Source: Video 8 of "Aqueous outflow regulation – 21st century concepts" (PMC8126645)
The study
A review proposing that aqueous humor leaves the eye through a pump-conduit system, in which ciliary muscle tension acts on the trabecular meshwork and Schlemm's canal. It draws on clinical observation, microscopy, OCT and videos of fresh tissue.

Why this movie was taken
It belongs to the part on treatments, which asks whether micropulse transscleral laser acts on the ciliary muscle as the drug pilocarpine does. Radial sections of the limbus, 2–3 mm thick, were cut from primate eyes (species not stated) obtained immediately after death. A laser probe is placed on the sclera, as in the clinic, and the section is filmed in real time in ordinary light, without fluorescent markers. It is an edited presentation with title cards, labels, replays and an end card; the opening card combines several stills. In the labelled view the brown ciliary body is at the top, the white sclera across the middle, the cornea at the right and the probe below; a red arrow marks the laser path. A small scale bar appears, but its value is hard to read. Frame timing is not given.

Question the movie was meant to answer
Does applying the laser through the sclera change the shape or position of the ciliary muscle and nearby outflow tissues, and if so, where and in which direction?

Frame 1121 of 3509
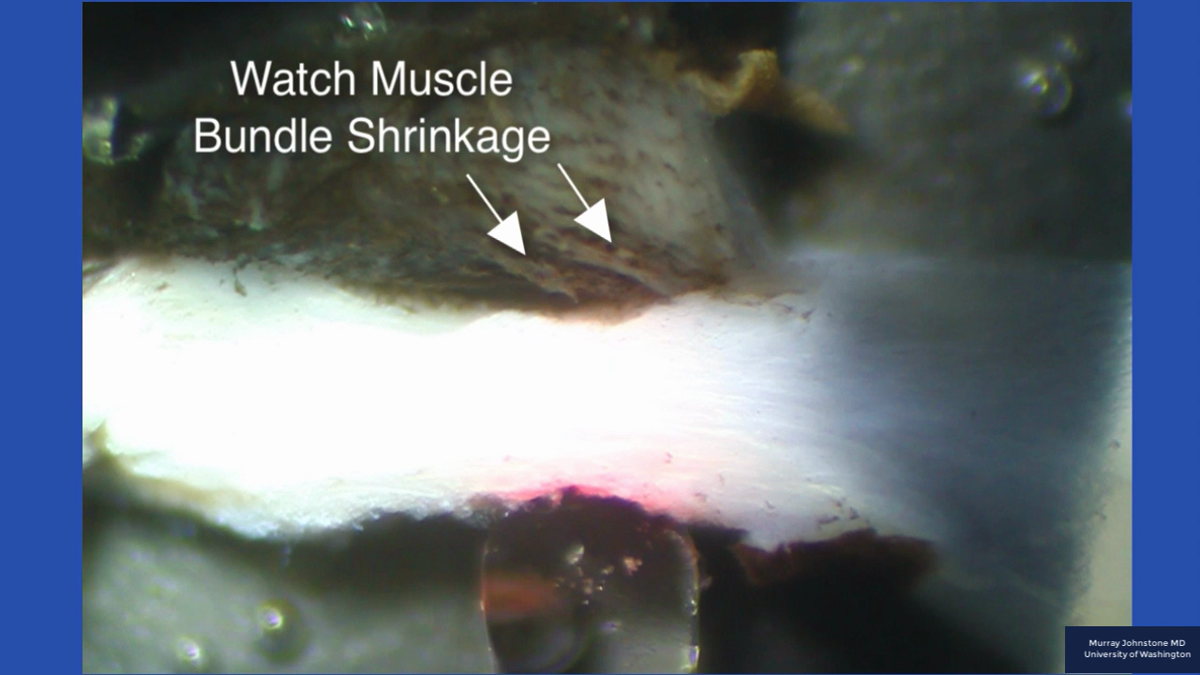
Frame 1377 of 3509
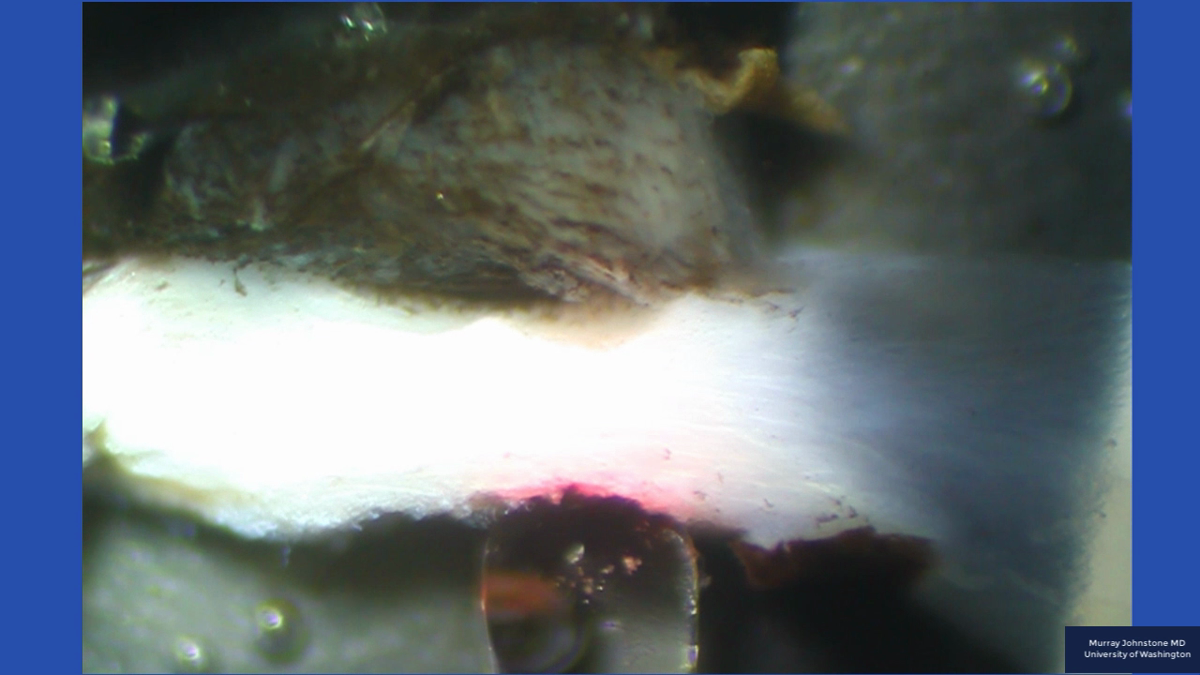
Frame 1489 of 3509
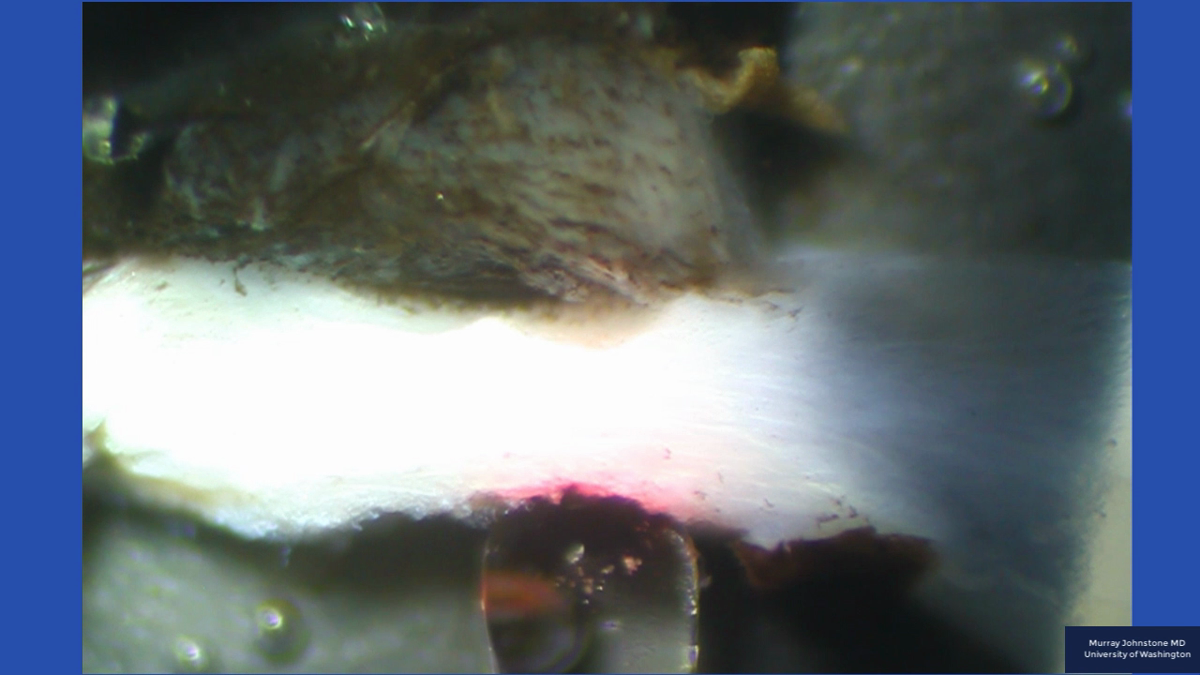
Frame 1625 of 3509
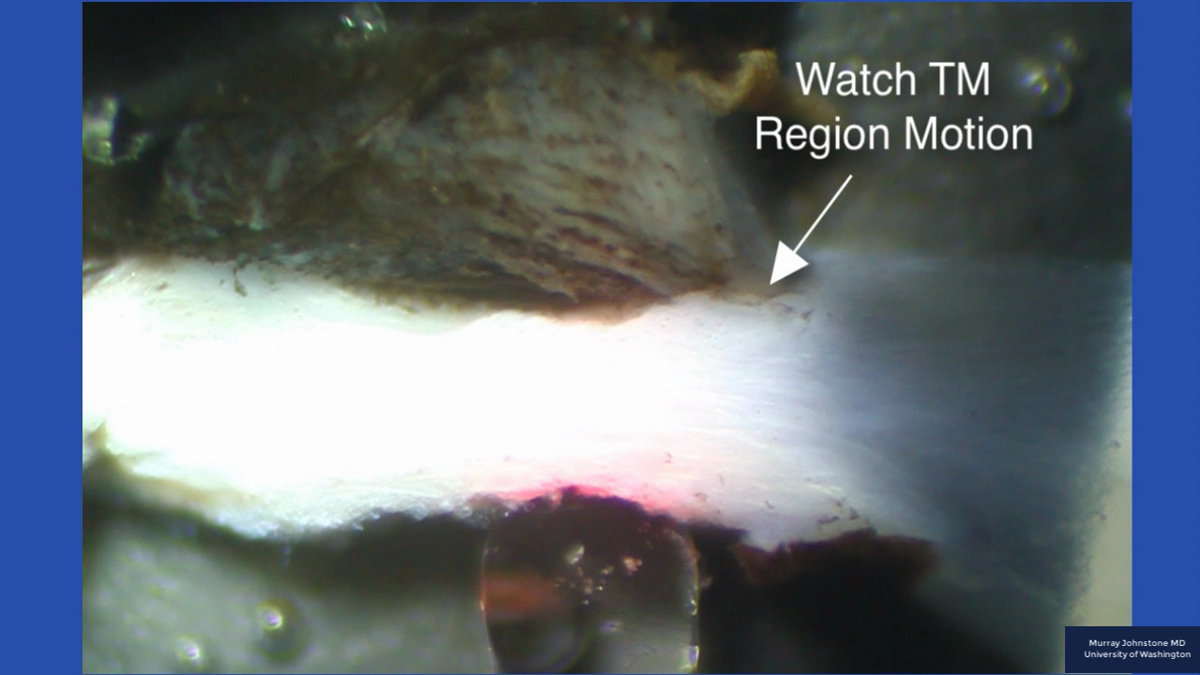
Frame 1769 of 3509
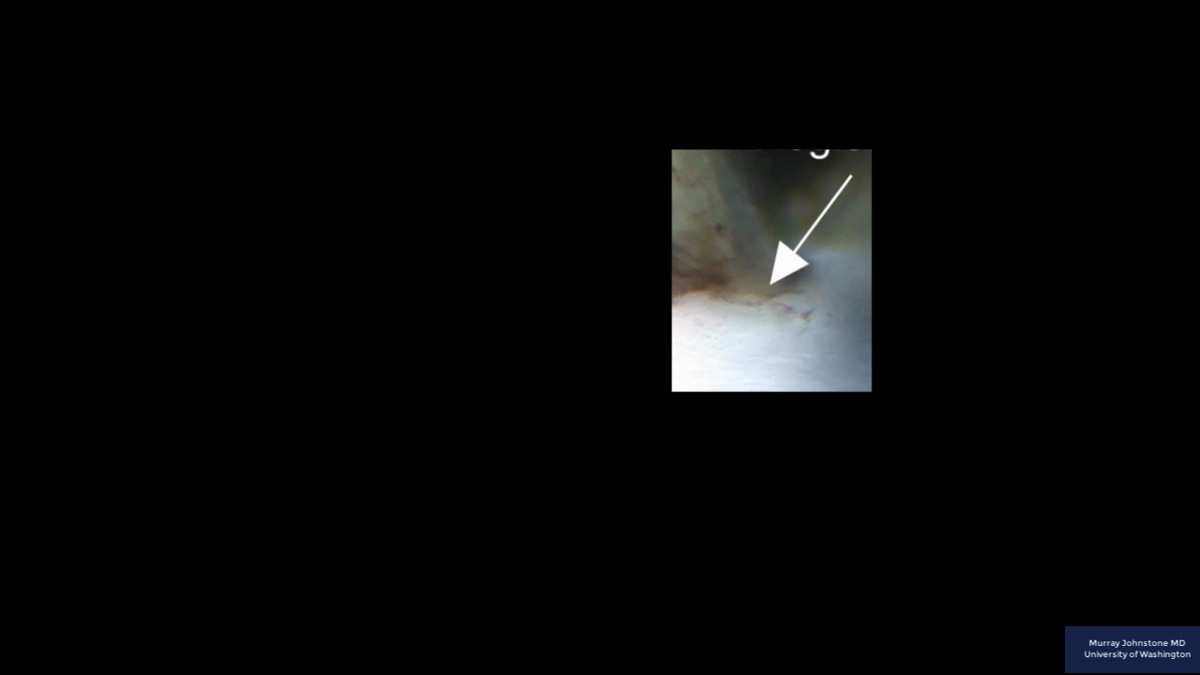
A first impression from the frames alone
The muscle shrinks before the neighbouring sclera changes, and the scleral change is a shallow dome based on the muscle. Seen: the pale outer strands crumple while the inner scleral border is still shallow. A tan zone then deepens into the sclera, fast at first and then hardly at all. It is broadest against the muscle and tapers toward the probe, and the same order appears in the replays (1489, 1602, 3404 to 3425). The caption 'Tissue Changes Confined to Longitudinal Ciliary Muscle' is shown over a pre-exposure view and does not account for this scleral change. Established: melanin absorbs near-infrared light far more than scleral collagen does. Inference: heat generated in pigmented muscle conducts back into collagen, making the inner sclera a secondary thermal target that could itself stiffen or shrink.

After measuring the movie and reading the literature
Laser-heated eye muscle shrinks; neighbouring sclera browns later
In one filmed laser shot on one slice of primate eye, the ciliary muscle moves almost at once and a shallow tan patch appears about half a pulse later in the white sclera touching it, although sclera beside the patch is already moving before the colour shows.

The evidence is one laser exposure of one slice; every replay checked is the same shot. No temperature, collagen measurement, unpigmented tissue or second exposure is available. Zero of five other movies opened show laser.

The reader said that muscle shrinks before sclera changes, and that the scleral change is a muscle-based dome caused by conducted heat.

The aiming light dims as motion starts and returns about 51 frames later, marking firing (inference). Against that clock, three of three muscle tracks reach half their displacement at 17-32 frames, the meshwork at 37-42 and tan at 42-47; tan begins at 31-34. The tan zone is broad at the muscle and narrows toward the probe, and its border drops about 20 px, mostly during firing. The early-fast, later-slow growth therefore coincides with firing and its end.

Several results cut against the first reading. Scleral tissue beside the zone moves by 9-14 frames, soon after muscle and well before tan. The sclera is clipped white, which could hide early darkening, though a scarcely clipped flank also darkens late. After about frame 1315 most of the border's further descent is tissue moving, not change spreading.

Is tan simply muscle covering sclera? One speck in white sclera passed all three measurement passes. On columns free of the speck, the blue<245 border moves from about 10.5 px short of it to 3 px beyond. The darker blue<225 border advances 13 px but stops 2-3 px short, and the surround dims only from 252 to about 240. So the tissue changed in place, but the proof is one speck at the faint edge.

The scleral motion is greatest at the inner surface (18 px) and absent about 50-65 px deeper. At matched depth the strip shortens 14% against that single anchor; my earlier 21% mixed depths. This gradient favours passive drag by muscle and spur over active scleral contraction.

Best explanation: heat from pigmented muscle alters abutting inner sclera, about 50%. What is seen is order, shape and in-place colour; heat, melanin, collagen and stiffening are untested.

The paper reports muscle shrinkage and spur retraction, not scleral colour; Figs 7, 10 and 20 do not show this experiment. The movie points to scleral motion, but its caption confines tissue changes to muscle over a pre-exposure view. Collateral heating beside pigment is already stated in PMC6205680. What remains new is the visible zone, its lag and depth in one shot, and an unread 2019 abstract naming the sclera may cover it.

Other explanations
1. Displaced muscle or pigment covering sclera. For: inner strands move 11-19 px toward sclera; after about 1315 border and tissue descend together. Against: the 13 px border advance past a visible speck. About 0.2 as main cause.

2. Clipping makes a simultaneous change look late. For: baseline 252-253. Against: the scarcely clipped flank x650-672 brightens to about 1327 and darkens only afterwards. About 0.3 that it explains much of the delay.

3. Collagen becoming translucent so brown tissue shows through. Not separable; about 0.35 as the optical basis, a form of thermal change.

4. Pigment or fluid wicking from muscle. Not tested; about 0.15.

5. Gain, drift or focus: fixed controls argue against. Below 0.05.

6. Scleral strain. Motion is largest near the inner surface and fades to zero with depth, as expected if muscle and spur drag it. Passive drag about 0.65, active contraction about 0.15, tilt or out-of-plane motion about 0.2.

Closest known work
Nearest opened: PMC6205680. It reviews Johnstone's 2017 Macaca fascicularis experiment (muscle action, posterior and inward spur movement, energy-dependent recoil) and states that non-pigmented tissue beside pigment suffers collateral damage by heat transfer. Same: mechanism in general form, spur motion, recoil. Left as new: only the visible inner-scleral zone, its lag behind muscle and its depth, in 1 exposure.

PMC11172512 (opened): OCT of human sclera six months after micropulse, showing looser, less reflective sclera; late, not acute. Its reference list names a 2019 Johnstone abstract whose title includes effects on the sclera; not available here, and it may already report this. Nemoto 2022 (rabbit scleral collagen) and Moussa 2020 (histology) are cited there and not opened.

PMC6904490 (opened): rabbit conjunctival and ciliary fibrosis at 4 weeks; not acute inner sclera.

PMC13415546 (searched within): no passage on micropulse or heating found with my words.

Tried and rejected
Replays as repeats: rejected, same exposure. Gain or drift: rejected. One-threshold tan depth: threshold-dependent, and blue<140 shows no descent. Dense optical flow at the border: shading mimics motion. Template tracking of the speck near the dark border: forward-back errors of 6-10 px, replaced by local minima. Border at the speck's own column: contaminated by the dark speck, replaced by flanking columns. The 21% shortening: mixed depths, narrowed to 14%. Speck (603,341): inconsistent between passes, not used. About two thirds of detected specks failed the consistency test. Probe-edge glare as laser leakage: it fades gradually, so not used as the clock.

